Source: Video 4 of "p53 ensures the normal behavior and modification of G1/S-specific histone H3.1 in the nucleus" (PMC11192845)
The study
The authors use human H1299 cancer cells, which lack p53, to test whether p53 influences where the histone H3.1 is found in the nucleus and how it is modified around the G1/S phase of the cell cycle.

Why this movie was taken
It is one of three FRAP movies of cells expressing p53 QM, a p53 with four mutations in its transactivation domain; three companion movies show cells without p53. Dronpa, a fluorescent protein that can be reversibly photobleached, was knocked in at the end of the HIST1H3A gene, so green reports H3.1-Dronpa. Cells were thymidine-blocked. Nuclear fluorescence was bleached for 0.5 s with a 488-nm laser at full power, then imaged at low power every 5 min for 2–3 h. The caption places photobleaching at frames 1, 2 and 3, without saying what each shows. Single panel; no printed clock or scale. The movie represents "nucleus #1" of a figure; which nucleus in the field that is remains unsure.

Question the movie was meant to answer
After bleaching, does H3.1-Dronpa signal return to the nucleus, and if so, when and where?

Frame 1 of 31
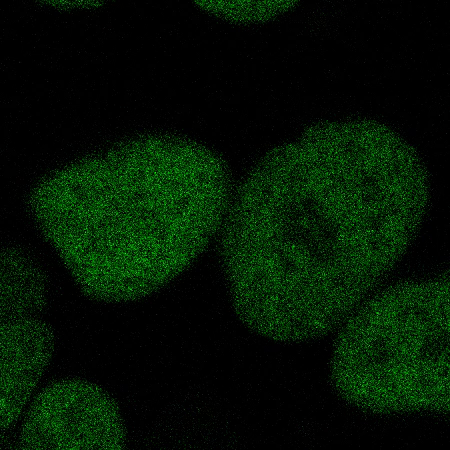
These H1299 nuclei package their DNA with a histone pool that includes H3.1-Dronpa, made from one tagged gene among the several that encode H3.1. In other work, CAF-1 loads H3.1 mainly onto newly replicated DNA, and once in a nucleosome H3.1 exchanges very slowly. The thymidine block starves cells of dCTP and holds many near G1/S, where large-scale deposition should be limited. The p53 QM these cells express carries transactivation-domain mutations expected to impair gene activation, so it can test whether p53 affects H3.1 without its usual transcriptional output.

At this point the chromatin still carries plentiful fluorescent H3.1: signal fills every nucleus, with almost none in the cytoplasm, as expected for a histone that is imported and mostly bound to DNA. The larger central nucleus has a dim interior region, probably a nucleolus, where chromatin is sparse. No nucleus shows a clear bleached area, so this looks like a pre-bleach state, although the caption does not confirm it.

Bleaching will darken the existing H3.1-Dronpa. Returning signal could then mean histone exchange, redistribution within the nucleus or import of new protein, but Dronpa can also switch back on without any histone moving.

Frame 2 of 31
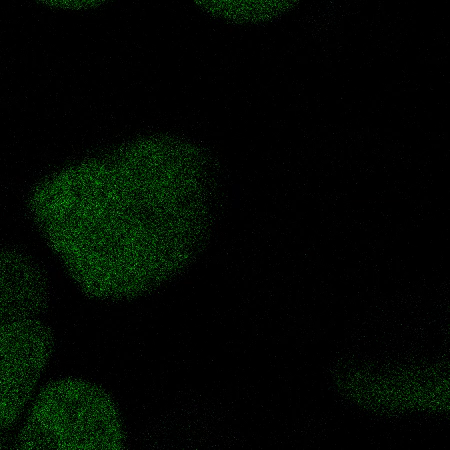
The bleaching pulse has switched off or destroyed the Dronpa on H3.1 throughout the larger central nucleus, which is now almost indistinguishable from background. The histones themselves are presumably still in its nucleosomes, just dark. Loss of the protein or movement of the nucleus is unlikely, because neighbouring nuclei hold their positions and the more distant ones stay fluorescent. This supports reading frame 1 as pre-bleach.

With no visible fluorescent chromatin left in this nucleus, redistribution from an unbleached part of it, which I listed earlier, can contribute little. Returning signal would need imported H3.1-Dronpa, including newly made protein, or Dronpa switching back on in place.

The light also reached both neighbours. The lower-right nucleus keeps signal only on the side away from the target, and the left one has dimmed along its facing edge. These partly bleached nuclei are useful: their remaining bright chromatin has not evened out across the nucleus, consistent with mostly bound H3.1, though little time may have passed.

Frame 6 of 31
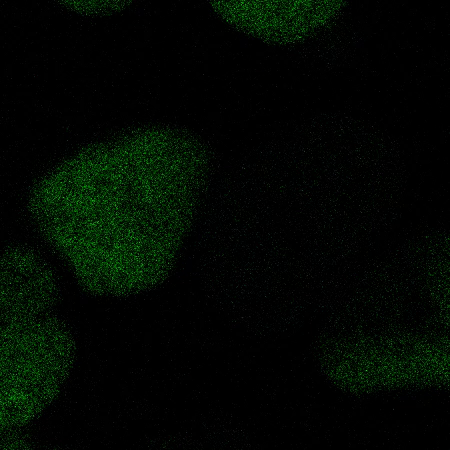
The bleached central nucleus is beginning to regain a trace of fluorescent H3.1-Dronpa. It stayed dark through frame 3, then a faint haze appeared from frame 4 and now outlines most of the nucleus, at roughly 5% of its frame 1 level. The haze is diffuse, with no clear foci or bright rim, so nothing yet points to deposition at particular chromatin sites. The nuclei barely move between frames 2 and 3 and shift clearly afterwards, so the 5-min imaging probably starts at frame 3 and this is about 15 min after bleaching. By then imported H3.1-Dronpa could contribute, but so could Dronpa switching back on in nucleosomes that never exchanged their histones. The movie cannot separate these.

The lower-right nucleus is an informative comparison. Its bleached part also gains weak signal, yet the boundary with its brighter chromatin persists. Most H3.1 there is therefore not mixing freely, which strengthens the earlier reading of a mostly bound pool. Neighbouring nuclei shift and change outline, probably through cell movement or focal drift, so their small brightness changes say little about histone turnover.

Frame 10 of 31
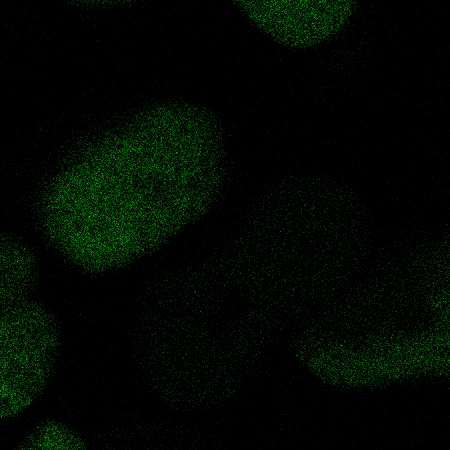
The bleached central nucleus keeps regaining H3.1-Dronpa signal at a steady pace. Its haze roughly doubles over frames 6–10 without a burst, making its outline easier to follow, yet it reaches only about a tenth of its frame 1 level by about 35 min after bleaching, if the 5-min frames start at frame 3. The signal spreads through both ends of the nucleus, with no foci or bright rim. That gives no sign of deposition concentrated at replication sites, though so weak a signal could hide small ones.

The lower-right nucleus again helps. Its bleached part was less completely darkened and stays somewhat brighter than the central nucleus, but the two gain about equally over this interval, while the border with its bright chromatin persists. Having an unbleached pool next door gives it no obvious advantage, so a source shared by both nuclei, either imported H3.1-Dronpa or Dronpa switching back on in place, seems more likely than spread of bound histone.

The central nucleus shifts and appears more elongated with a slight waist, while its left neighbour becomes more oval. Cell movement, nuclear deformation or a changing focal plane could explain this, so neither shape implies chromatin remodelling.

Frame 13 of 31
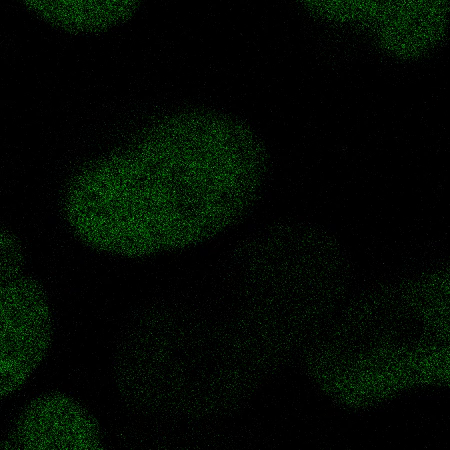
The bleached central nucleus continues to regain H3.1-Dronpa over these roughly 15 minutes. Its haze strengthens by about a third, to around 15% of its frame 1 level, and stays spread through both ends without foci, so recovery is slow but has not levelled off. In other work, light near 490 nm drives Dronpa from bright to dark (PMC9223536), so imaging could hide part of any return. Related photoswitchable proteins drift back to their bright state in the dark over anything from minutes (PMC3786930) to many hours (PMC4702087). Reactivation without histone movement therefore stays possible, as does slow import.

The lower-right nucleus still keeps a brighter band beside its bleached part. That contrast has survived to about 50 minutes if the 5-min frames start at frame 3, even as the nucleus changes shape, as expected if most H3.1 stays in nucleosomes that move with the chromatin.

The nuclei travel in different directions: the left neighbour turns and moves toward the central nucleus, which shifts away from it. This favours cell movement over a uniform stage drift, though focus may also change.

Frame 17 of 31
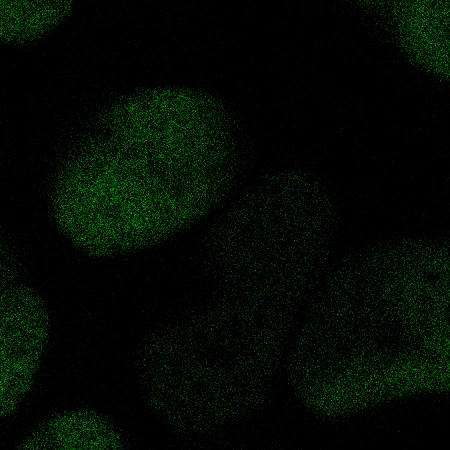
The bleached central nucleus goes on recovering H3.1-Dronpa. By about 70 minutes, if the 5-min frames start at frame 3, its haze is roughly a quarter stronger than at frame 13 and near a fifth of its frame 1 level, still well below its unbleached neighbours. It stays diffuse, without foci or a bright rim, so there is still no sign of local deposition. Slow import would fit, but so would Dronpa switching back on in place.

The lower-right nucleus keeps its bright band, but the band's contrast with the bleached part is lower because the bleached part has brightened; the band itself holds about the same brightness. Bound histone spreading out of the band should have dimmed it, so this filling-in more likely comes from the same source that feeds the central nucleus, and most H3.1 still appears bound.

The central nucleus bends into two lobes joined by a waist, and its left neighbour becomes rounder. Both lobes share the haze, so this is probably deformation as the cells move; nothing shows division.

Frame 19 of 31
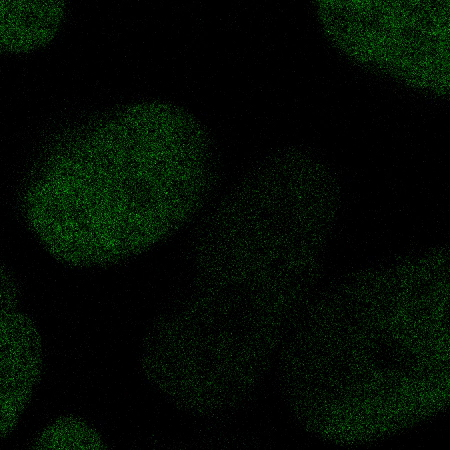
The bleached central nucleus gains a little more H3.1-Dronpa signal over these roughly 10 minutes, in step with its earlier pace, reaching a little over a fifth of its frame 1 level at about 80 minutes if the 5-min frames start at frame 3. Its haze remains diffuse in both lobes, and nothing marks a preferred site of deposition. The waist becomes shallower and the lobes join more broadly, which supports reversible bending of the nucleus over division.

In the lower-right nucleus, the border of the bright band blends more gradually into the bleached part, although a gradient remains. The band holds its brightness while the bleached part edges up, so the softer border does not mean that histones are leaving the band. A tilt or focus change could blur it further. The left neighbour, largely spared by the bleach, also holds its brightness, so low-power imaging is costing it little fluorescence overall, and neither bleaching nor net histone gain is evident there. It now moves away from the central nucleus, reversing its earlier approach, as migrating cells can do.

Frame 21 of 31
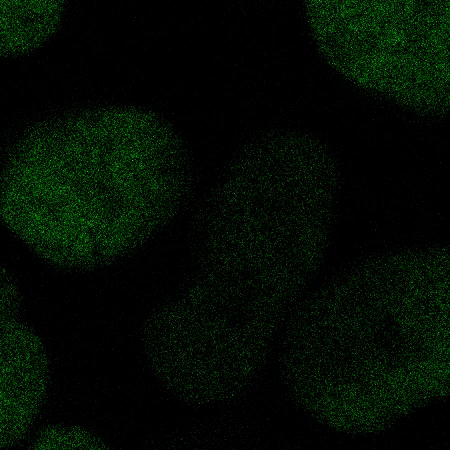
The bleached central nucleus still holds a diffuse, slowly growing pool of fluorescent H3.1-Dronpa. Its gain over these roughly 10 minutes is small against the frame-to-frame noise but follows the same upward course, to nearly a quarter of its frame 1 level at about 90 minutes if the 5-min frames start at frame 3. Both lobes share the haze without foci, and the nucleus stays bent but continuous, giving no sign of division.

The lower-right nucleus keeps a gradient toward its brighter lower margin, so its H3.1 has still not fully mixed, consistent with a mostly bound pool. A dark interior patch, probably a nucleolus where chromatin is sparse, persists as the nucleus changes shape, so it should not be read as local H3.1 loss.

The left neighbour keeps moving away from the central nucleus, and its chromatin looks more uneven by the end, with a narrow dark cleft at its lower edge. A fold in the nuclear envelope or a new focal plane is a likelier cause than histone turnover.

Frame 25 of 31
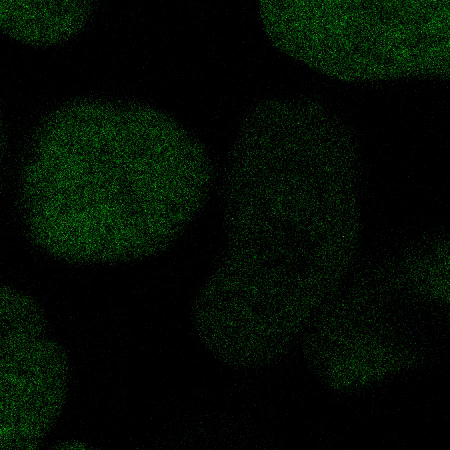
The bleached central nucleus keeps gaining H3.1-Dronpa, its haze strengthening by nearly a fifth over these 20 minutes to more than a quarter of its frame 1 level, at about 110 minutes if the 5-min frames start at frame 3. The gain is shared through the nucleus and forms no foci. Its upper part broadens and the whole nucleus shifts toward the lower-right nucleus. Recovery remains slow and incomplete but shows no sign of stopping, so whatever supplies it, imported histone or Dronpa switching back on, is still available.

The lower-right nucleus changes most. From frame 22 its lower edge flattens and then draws inward, and by frame 25 its middle is nearly dark, leaving blurred signal at its lower end and far side. It is probably tilting or leaving the focal plane, perhaps as the central cell crowds it, since bound histone should not vanish so quickly. It no longer serves as a reliable comparison for H3.1 mobility.

The left neighbour loses its dark cleft as it rounds and moves back toward the central cell, supporting a transient fold or focus change.

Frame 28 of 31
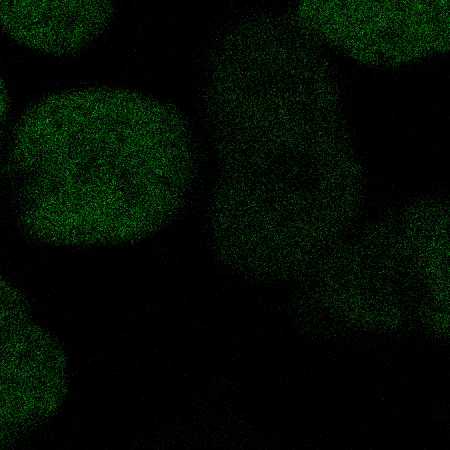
The bleached central nucleus still gains H3.1-Dronpa slowly, reaching about 30% of its frame 1 level by about 125 minutes if the 5-min frames start at frame 3. Its haze stays diffuse and free of foci while the whole nucleus moves steadily away from the lower-right nucleus, until its leading end lies beside the bright upper-right one. The trailing lobe broadens into the rest and the waist becomes shallower, again pointing to reversible bending, probably as the cell migrates.

The lower-right nucleus refills its dark middle, mostly between frames 27 and 28. The central nucleus needed over an hour to regain a comparable signal, so this return is too fast for histone supply, which supports tilt or focus as the cause of the earlier loss. Relief of crowding as the central nucleus withdraws could have helped. Its far side remains brighter, but is no firm guide to H3.1 mobility.

The left neighbour becomes patchier, with a dark notch on its outer edge, probably nucleoli, a fold or a new focal plane.

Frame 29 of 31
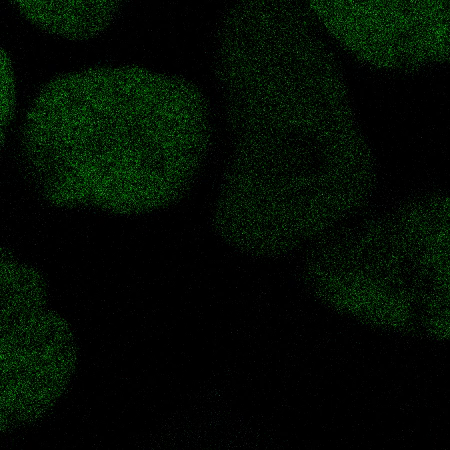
The bleached central nucleus carries on its slow recovery of H3.1-Dronpa, to about a third of its frame 1 level at about 130 minutes if the 5-min frames start at frame 3. Its haze stays diffuse as its leading end passes beyond the field, and a small dark patch within the lower lobe stands out against the brighter chromatin around it, probably a nucleolus where chromatin is sparse. The waist reappears on the side facing the left neighbour, so the nucleus keeps bending without dividing.

The lower-right nucleus sharpens along its lower margin and shows a brighter band there again. Such quick restoration fits a return toward focus better than new H3.1 deposition.

The left neighbour's outer notch becomes shallower but leaves a dim recess lower on the same side, so a dent moving partly out of focus is likelier than nucleoli. It, the central nucleus and the other left-hand nuclei shift in roughly the same direction, while the upper-right nucleus does not follow, so cells are probably moving together, although some drift could add to it.

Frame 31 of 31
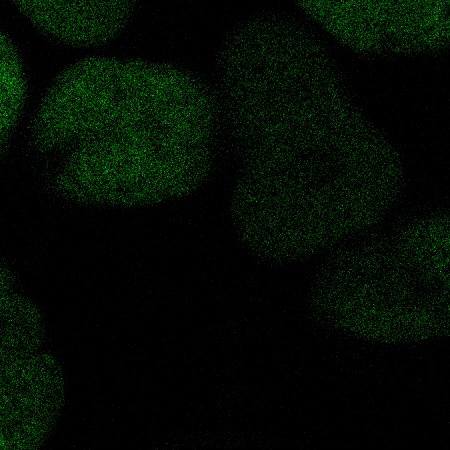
The bleached central nucleus ends the movie with its H3.1-Dronpa partly recovered, to a little over a third of its frame 1 level and about 40% of its left neighbour's brightness, at about 140 minutes if the 5-min frames start at frame 3. The haze fills both lobes without foci or a bright rim. The leading end comes back into view still joined to the rest across the waist, so the nucleus stayed bent and did not divide.

Overall, signal returned early, diffusely and at a nearly constant rate, with no plateau. Meanwhile the left neighbour kept almost the same brightness after the bleach. Net addition of new H3.1-Dronpa at the rate seen in the central nucleus should have brightened it too, unless old signal was lost equally fast. Dronpa switching back on in stable nucleosomes therefore fits well, though balanced histone turnover could give the same course. This movie alone cannot show what p53 QM contributes.

The left neighbour dims along its outer side, then shows a deep notch there. Since a notch and then a recess appeared on that side at frames 28 and 29, a lasting nuclear indentation moving through focus seems likelier than a transient fold. The lower-right nucleus's band fades again, too quickly for histone turnover.

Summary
H3.1 normally enters chromatin mainly through CAF-1 during DNA replication, then stays in nucleosomes for long periods; in HeLa cells H3.1-GFP also recovers slowly after bleaching (PMC4714512). Thymidine should hold many of these H1299 cells near G1/S, where deposition is limited. In frame 1, H3.1-Dronpa filled every nucleus. By frame 2, the pulse had darkened almost all of it in the central nucleus and part of it in the lower-right one; spared nuclei also dimmed modestly. The nuclei barely moved between frames 2 and 3, so I count 5-min intervals from frame 3. A faint, diffuse haze returned by about 5 min (frame 4) and then rose almost linearly, to about 11% of the frame 1 level at 35 min (frame 10), 23% at 80 min (frame 19) and 36% at 140 min (frame 31), without a plateau. The left neighbour, largely spared, held nearly constant brightness after frame 2. The central nucleus bent into two joined lobes and migrated without dividing. The lower-right nucleus kept a clear bleach boundary for about 50 min, as expected if most H3.1 is bound.

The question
The movie answers this partly. Signal does return to the bleached central nucleus: it is nearly absent in frames 2 and 3, first visible at frame 4 (about 5 min), and rises steadily to a little over a third of its starting level at frame 31, still incomplete and still climbing. It returns throughout the nucleus, including both lobes, without visible foci or a bright rim, and is weakest in a probable nucleolus. The movie does not show whether H3.1 was imported or incorporated, because Dronpa can switch back on in histones that never moved, while light near 490 nm switches it off (PMC9223536). Nor can it show the effect of p53 QM. In the companion movies, bleached nuclei without p53 also recovered steadily, to roughly 20–30% by frames 28–31, against roughly 30–35% in the p53 QM nuclei. With four nuclei each and unmatched starting brightness, that difference is only suggestive. Which nucleus is "nucleus #1" is uncertain, though the fully bleached central one is the likeliest.

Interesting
1. The central nucleus and the bleached part of its lower-right neighbour gained similar signal over frames 6–10, although only the neighbour retained bright chromatin, and the spared left nucleus did not brighten at all. A shared source is likely; Dronpa reactivation, or turnover that replaces old signal, fits better than net addition of new histone. Recovery in fixed cells would reveal photophysics; cycloheximide would test the need for new protein.

2. The lower-right nucleus lost contrast by frames 17–19 because its bleached part filled in while its bright band held its level. I am fairly confident that most H3.1 stayed bound, since spread out of the band should have dimmed it. Z-stacks of half-bleached nuclei, with a DNA marker and an unbleached control, would separate slow exchange from focus and reactivation.

3. Two companion nuclei without p53 regained clear foci or rims around nucleoli, whereas this nucleus stayed diffuse. In at least one, bright chromatin patches were already visible before bleaching, so the pattern may reflect existing dense chromatin, cell-cycle stage or focus rather than new deposition. Replication labelling with a PCNA marker in both cell lines would test this.

